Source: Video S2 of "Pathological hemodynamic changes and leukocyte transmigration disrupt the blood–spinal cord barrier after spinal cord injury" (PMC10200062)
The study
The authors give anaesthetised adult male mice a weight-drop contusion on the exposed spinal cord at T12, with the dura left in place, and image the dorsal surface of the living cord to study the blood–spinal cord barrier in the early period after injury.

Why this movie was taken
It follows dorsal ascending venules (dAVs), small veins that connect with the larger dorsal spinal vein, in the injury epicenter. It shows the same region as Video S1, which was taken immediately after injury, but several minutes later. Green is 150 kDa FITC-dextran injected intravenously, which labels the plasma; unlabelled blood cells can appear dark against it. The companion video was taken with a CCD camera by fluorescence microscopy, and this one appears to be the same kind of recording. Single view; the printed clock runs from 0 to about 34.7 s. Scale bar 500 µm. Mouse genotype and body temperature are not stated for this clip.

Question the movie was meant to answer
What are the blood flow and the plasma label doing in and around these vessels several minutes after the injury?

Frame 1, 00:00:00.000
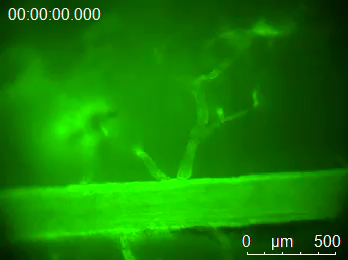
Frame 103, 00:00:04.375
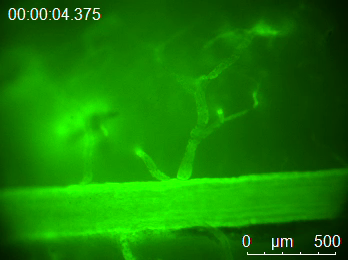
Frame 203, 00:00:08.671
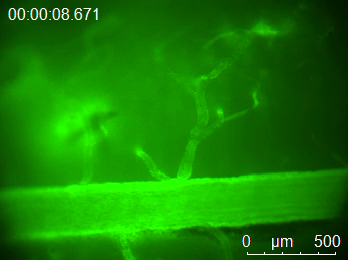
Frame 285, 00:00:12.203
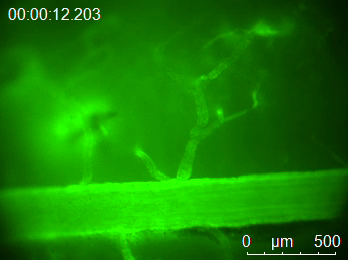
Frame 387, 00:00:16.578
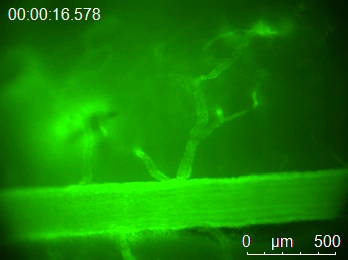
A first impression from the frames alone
One tributary stops, drains and stops again within half a minute while its outlet keeps racing. Seen (notes): packed speckle creeps at about 7 µm/s until about 4 s, moves haltingly, exceeds 200 µm/s at about 7 s, becomes too fast to follow, slows from about 20 s and is back near 13-20 µm/s after 27.5 s. The dorsal vein beside it stays at about 6-7 mm/s. Inference: the control lies inside this venule or in its feeding bed. Candidates are a loose cell plug that breaks and re-forms, shear-dependent red cell aggregation (slow blood clumps, resists flow and slows further), arteriolar vasomotion, or blood switching to another drain. Intermittent rather than fixed stasis minutes after contusion would mean that a single short recording misclassifies vessels as perfused or blocked.

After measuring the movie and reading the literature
A bruised-cord vein restarts, then stalls again
Minutes after a spinal cord bruise in one mouse, blood in one of six small vein segments examined was nearly still, ran fast for about 15-20 seconds and then fell back to a crawl, while the large vein it empties into did not stall.

Limits first: this is one venule of six segments examined, in one mouse, with one complete episode. There is no uninjured control, and the cause cannot be tested in this movie.

After contusion, blood in small dorsal venules of the mouse cord can stand still and then run again. The source paper reports this and captions the movie as stasis being eliminated by flow acceleration. In this venule the clearance did not last.

A kymograph along the venule below the dorsal vein shows cells creeping toward the vein at 3-7 µm/s to about 3.8 s, lurching at 4.0-4.7 s, slowing, then breaking free at 6.5 s. At 7-8 s speed is about 200-260 µm/s, then too fast to measure until about 19 s. It falls through 165-200 at 20-22 s and about 66 at 25-26 s to 6-17 µm/s after 27.3 s, apart from brief lurches whose size is insecure because they lie near compression keyframes.

The change is local. Speckle correlation between frames is 0.92 while slow, 0.16-0.38 in the fast period and 0.88 when slow again; the other five segments stay within 0.29-0.62 and the dorsal vein at 0.14-0.16, with no matching swing. None of 394 patches elsewhere reaches this venule's twofold change. Tissue motion keeps one steady rhythm, and the venule does not narrow.

The dorsal vein did not stall, but the reader's 6-7 mm/s is unverified: the method gave 0.4-0.5 mm/s in Video S1 and no peak here. Two drifts count against a fully constant background: the vein's contrast and frame-difference index fall about 15%, and the venule dims by 6% while most neighbours brighten.

In Video S1 the same venule stopped, moved at about 39 µm/s and slowed again, without a fast phase. No other movie shows the full episode; Video S3 is coarsely sampled and steady, Video S4 not testable.

A movable cellular obstruction outside the field is the best guess (about 45%). Red cell aggregation is a serious rival, since venules favour it and the label is dextran; competing drains and arteriolar tone remain open.

The source figures opened, including Fig. S4, show pooled or single line-scan velocities, not one venule over seconds. Intermittent stalling is already described for brain capillaries after trauma. What remains new is narrow: one wide cord venule relapsing within about 20 seconds of restarting.

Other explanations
1. Shear-dependent red cell aggregation as main cause (about 22%). For: added dextran lowers venular flow, more so at low pressure (PMC4605724), and the label here is itself 150 kDa dextran, so the label could contribute; gradual slowing fits. Against: the decline starts from fast flow, where aggregates should break up; coarser speckle is confounded by motion blur.

2. Redistribution between drains, or network oscillation (about 17%). For: modelled networks oscillate unforced (PMC9270315). Against: no reversal in resolvable phases. Other drains not in view.

3. Upstream arteriolar vasomotion (about 11%). Not testable. The abrupt lurches do not suit a smooth cycle.

4. Artefact of motion, focus or codec (under 3%). Against: speckle travels along the vessel; no null patch exceeds 1.40; five other segments are flat.

5. dSV or systemic pressure change (about 2%). Against: other venules and dSV flat, steady 1.34 Hz rhythm. The paper's blood pressure rises only over minutes (Fig. S4g).

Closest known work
Nearest opened: PMC13681361 (review) defines "intermittent stalling" as repeated stop-start cycles of red cell transit after brain trauma, focal and reversible. Left as new: a venule of about 50 µm rather than a capillary of 3-8 µm, in cord, relapsing within about 20 s of restarting.

PMC10200062 (source, opened): same movie; stasis and clearance, no relapse in the passages read.

PMC4605724 (opened): dextran-induced aggregation lowers venular flow in rat muscle; a mechanism lead, no stop-start episode in the passages read.

PMC11014502 (opened): mouse cord ascending venules, flow speeds and deliberate photothrombotic block; no spontaneous start-stop in the passages read.

PMC4437044 (opened): cord flow 30-120 min after hemisection; progressive slowing.

PMC9270315 (opened): theory of unforced network oscillations.

PMC2033822 (abstract only): "intermittent flow and stasis frequency" in tumour venules after NOS inhibition; same behaviour, no trauma.

PMC12340613, PMC10495839 (abstracts only): brief capillary stalls in brain.

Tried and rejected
- dSV speed in Video S2: no displacement peak, although the method worked in S1.
- Speed at 8-19 s: scattered, aliased peaks, including 1190 µm/s at the search edge; no number claimed.
- Negative lag-4 and lag-10 estimates at lurches: aliasing by the kymograph, not reversal.
- Breathing or motion as cause: constant rhythm.
- Vessel narrowing: none. My earlier idea that the slight widening is label build-up is withdrawn as untested, since the vessel dims.
- Matching stall in other venules: none in five segments, now tested by speckle correlation. The far-left one is out of focus, so weakest.
- Coarser speckle as proof of aggregation: confounded by motion blur.
- A slow dark near-wall track at about 10-13.5 s, perhaps a rolling leukocyte: unlabelled, not pursued.

